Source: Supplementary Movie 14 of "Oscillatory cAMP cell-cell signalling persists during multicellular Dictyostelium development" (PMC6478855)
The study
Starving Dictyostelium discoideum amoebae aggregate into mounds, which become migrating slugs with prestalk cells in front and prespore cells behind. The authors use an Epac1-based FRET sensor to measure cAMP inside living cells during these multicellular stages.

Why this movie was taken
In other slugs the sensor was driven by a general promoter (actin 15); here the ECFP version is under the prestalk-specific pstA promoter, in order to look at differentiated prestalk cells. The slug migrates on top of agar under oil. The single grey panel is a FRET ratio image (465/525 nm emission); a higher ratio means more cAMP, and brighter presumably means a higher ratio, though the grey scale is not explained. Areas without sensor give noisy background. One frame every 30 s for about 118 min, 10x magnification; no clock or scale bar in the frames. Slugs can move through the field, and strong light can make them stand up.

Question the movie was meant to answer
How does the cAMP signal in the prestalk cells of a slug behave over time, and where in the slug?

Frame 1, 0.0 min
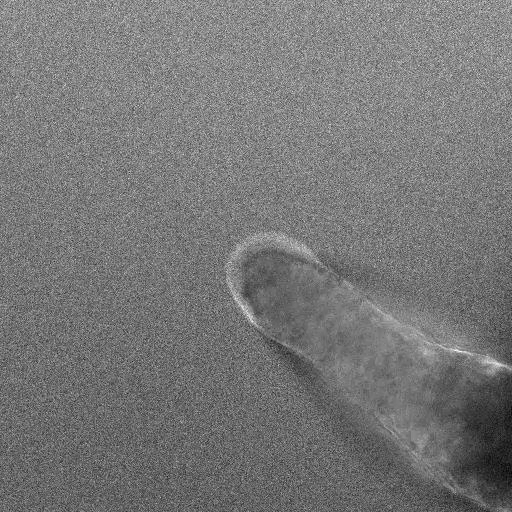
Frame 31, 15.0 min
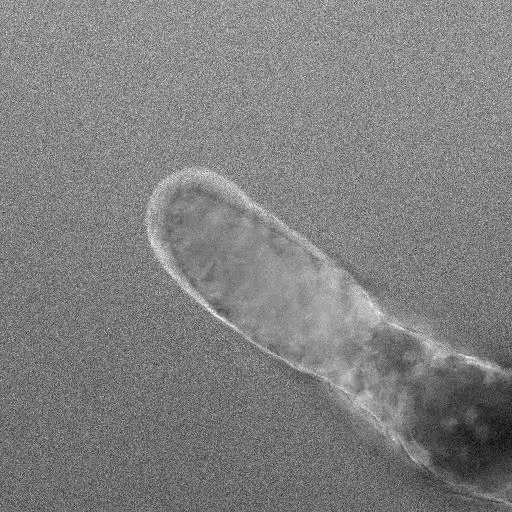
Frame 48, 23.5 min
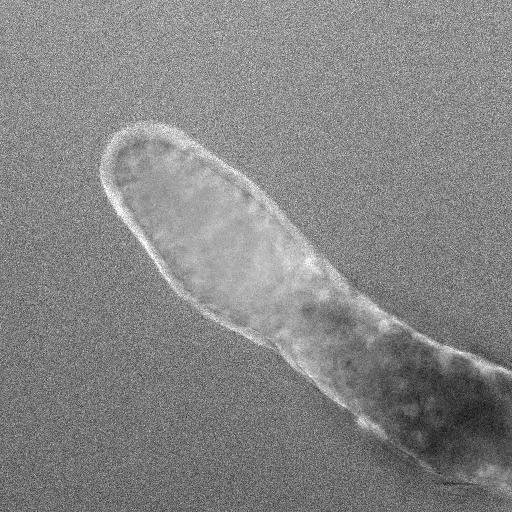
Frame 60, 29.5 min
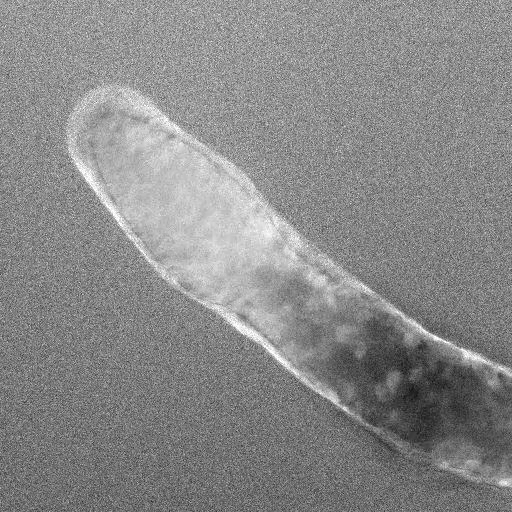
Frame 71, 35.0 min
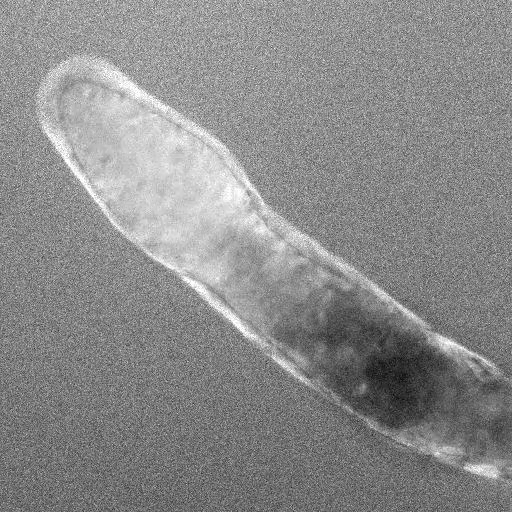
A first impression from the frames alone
Repeated falls of the prestalk FRET ratio, each starting near the tip and passing backward. Seen in frames (times from my notes): five clear falls begin at about 2, 13.5, 20, 30 and 36 min. The sheets show the zone darker at 15-16.5 min than at 13 min, and the front darker than the rear at 36.5 min. Each order is tip first, rear later, while the cells move forward. The tissue behind and the agar do not dip with the zone. Established: starving Dictyostelium relays cAMP in waves, but whether slug cells still do so is debated, and another sensor found no oscillations in slugs (PMC6345914). Inference: differentiated prestalk cells still take part in periodic cAMP signalling organised from the tip. A slow rise hides the pulses from the eye.

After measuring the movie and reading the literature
Slug-front cAMP dips pass backward, already published
In one migrating slime-mould slug, the cAMP sensor signal in the front (prestalk) cells drops five times in 37 minutes, each drop running from near the tip toward the neck; the source paper already plots these drops and describes waves from the tip.

The test that would settle the cause cannot be run here: there are no separate colour channels, no cAMP-blind sensor and no caffeine in slugs. What follows is what is seen.

The front of a Dictyostelium slug is made of prestalk cells, and in this movie only they should carry the cAMP sensor. The first reader saw the ratio fall five times, each fall beginning near the tip and passing backward. That holds in 5 of 5 falls of this one slug. Along a midline that moves with the slug, falls start at about 1.5, 13.5, 20, 29.5 and 36 min and take 4 to 15% off the front of the zone. The largest one-frame steps are 2 to 4 times the largest step in agar, which does not dip. The half-fall comes later toward the neck, at about 160-215 um/min by an inferred pixel size. The delay is only one to three frames, so order is clear but speed is rough. The fall is sharp and the recovery slow.

Oscillation repeats in 3 of 3 other slug movies. Backward order is less uniform: Movie 13 shows it in 2 of 4 falls and none within error in the others; Movie 11 shows lags of up to 2 min behind the tip; in Movie 12 order was not measured.

The best explanation is periodic cAMP signalling from near the tip, seen by a nearly saturated sensor. The paper reports that caffeine lowers the ratio and a cAMP analogue raises it.

The finding is already in the source paper. Fig. 8f plots these falls from this slug, on the same rising baseline. The text concludes that differentiated prestalk cells in the tip generate the oscillations and reports backward waves of about 200 um/min. The disagreement with the Flamindo2 study, which saw none in 24 slugs, is public. Only the delay within this slug's pstA zone is unplotted.

One link is left. In this slug the front edge brakes at 5 of 5 falls. Movie 13 goes against it: tip speed mostly rises during its falls, and the correlation is not significant. Texture tracking just behind the tip is also weak (r 0.27), and the neck clearly speeds up in only 2 of 5 falls. The link therefore applies to one slug, its cause is untested, and it keeps alive a rival in which movement or shape alters the ratio. Simple background dilution is excluded for falls 1, 4 and 5 only. Periodic cell movement in slugs is known, so I treat this as a minor lead.

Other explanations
1. Movement or shape artefact (about 15%). For: the rim edge brakes at 5 of 5 falls, to 0.7-4 px/min, and the ratio may not be background-subtracted. Against: fall 1 (about 107 to 93) lies below agar level and falls 4-5 (about 185 to 172 and 198 to 185) above it, yet all go down, so simple dilution by background cannot explain these three; falls 2 and 3 are not decided by this test. In Movie 13 similar ratio falls come without braking. Untested: raw channels.
2. Stage, lamp or focus jumps (under 3%). Against: flat agar, ordered timing, and the tissue at 240 px speeds up as the tip slows in 2 of 5 falls (2 and 4). Stage movement is not directly testable, as the agar is featureless.
3. Noise or display scaling (under 1%). Against: steps 2-4 times the largest agar step; the authors' own trace has the same falls.
4. pH or another non-cAMP effect on the fluorophores (about 5%). Not testable here.

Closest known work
PMC6478855 (opened, source): same movie, same falls, same conclusion. Left as unplotted: only the delay inside the pstA zone of this slug. PMC6345914 (opened in passages): Flamindo2 sensor, 24 migrating slugs watched for 20 min, none with cAMP oscillations, while cell velocity oscillated with periods of 7.75 min (anterior) and 8.25 min (posterior); opposite result on cAMP, and the authors allow that other conditions might reveal waves. PMC9300675 (abstract only): calcium waves that depend on cAMP relay disappear at slug onset. Dormann and Weijer 2001, Development (not opened; title seen in a reference list): propagating waves coordinate periodic cell movement in slugs.

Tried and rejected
Dilution of the signal by background (rejected for falls 1, 4 and 5; undecided for 2 and 3). Stage drift (unlikely: 240 px tissue speeds up while the tip slows in 2 of 5 falls). Focus loss (no clear sharpness change). Inverted polarity, i.e. falls being cAMP rises (not favoured: 465/525, and caffeine lowers it in the paper). Tip-speed coupling as a general rule (rejected: absent in Movie 13). First tracking attempt failed on a library argument. Texture tracking at 150 and 200 px gave a few impossible negative jumps, not used. Analysis past 44 min dropped: saturation and the zone leaving the field.

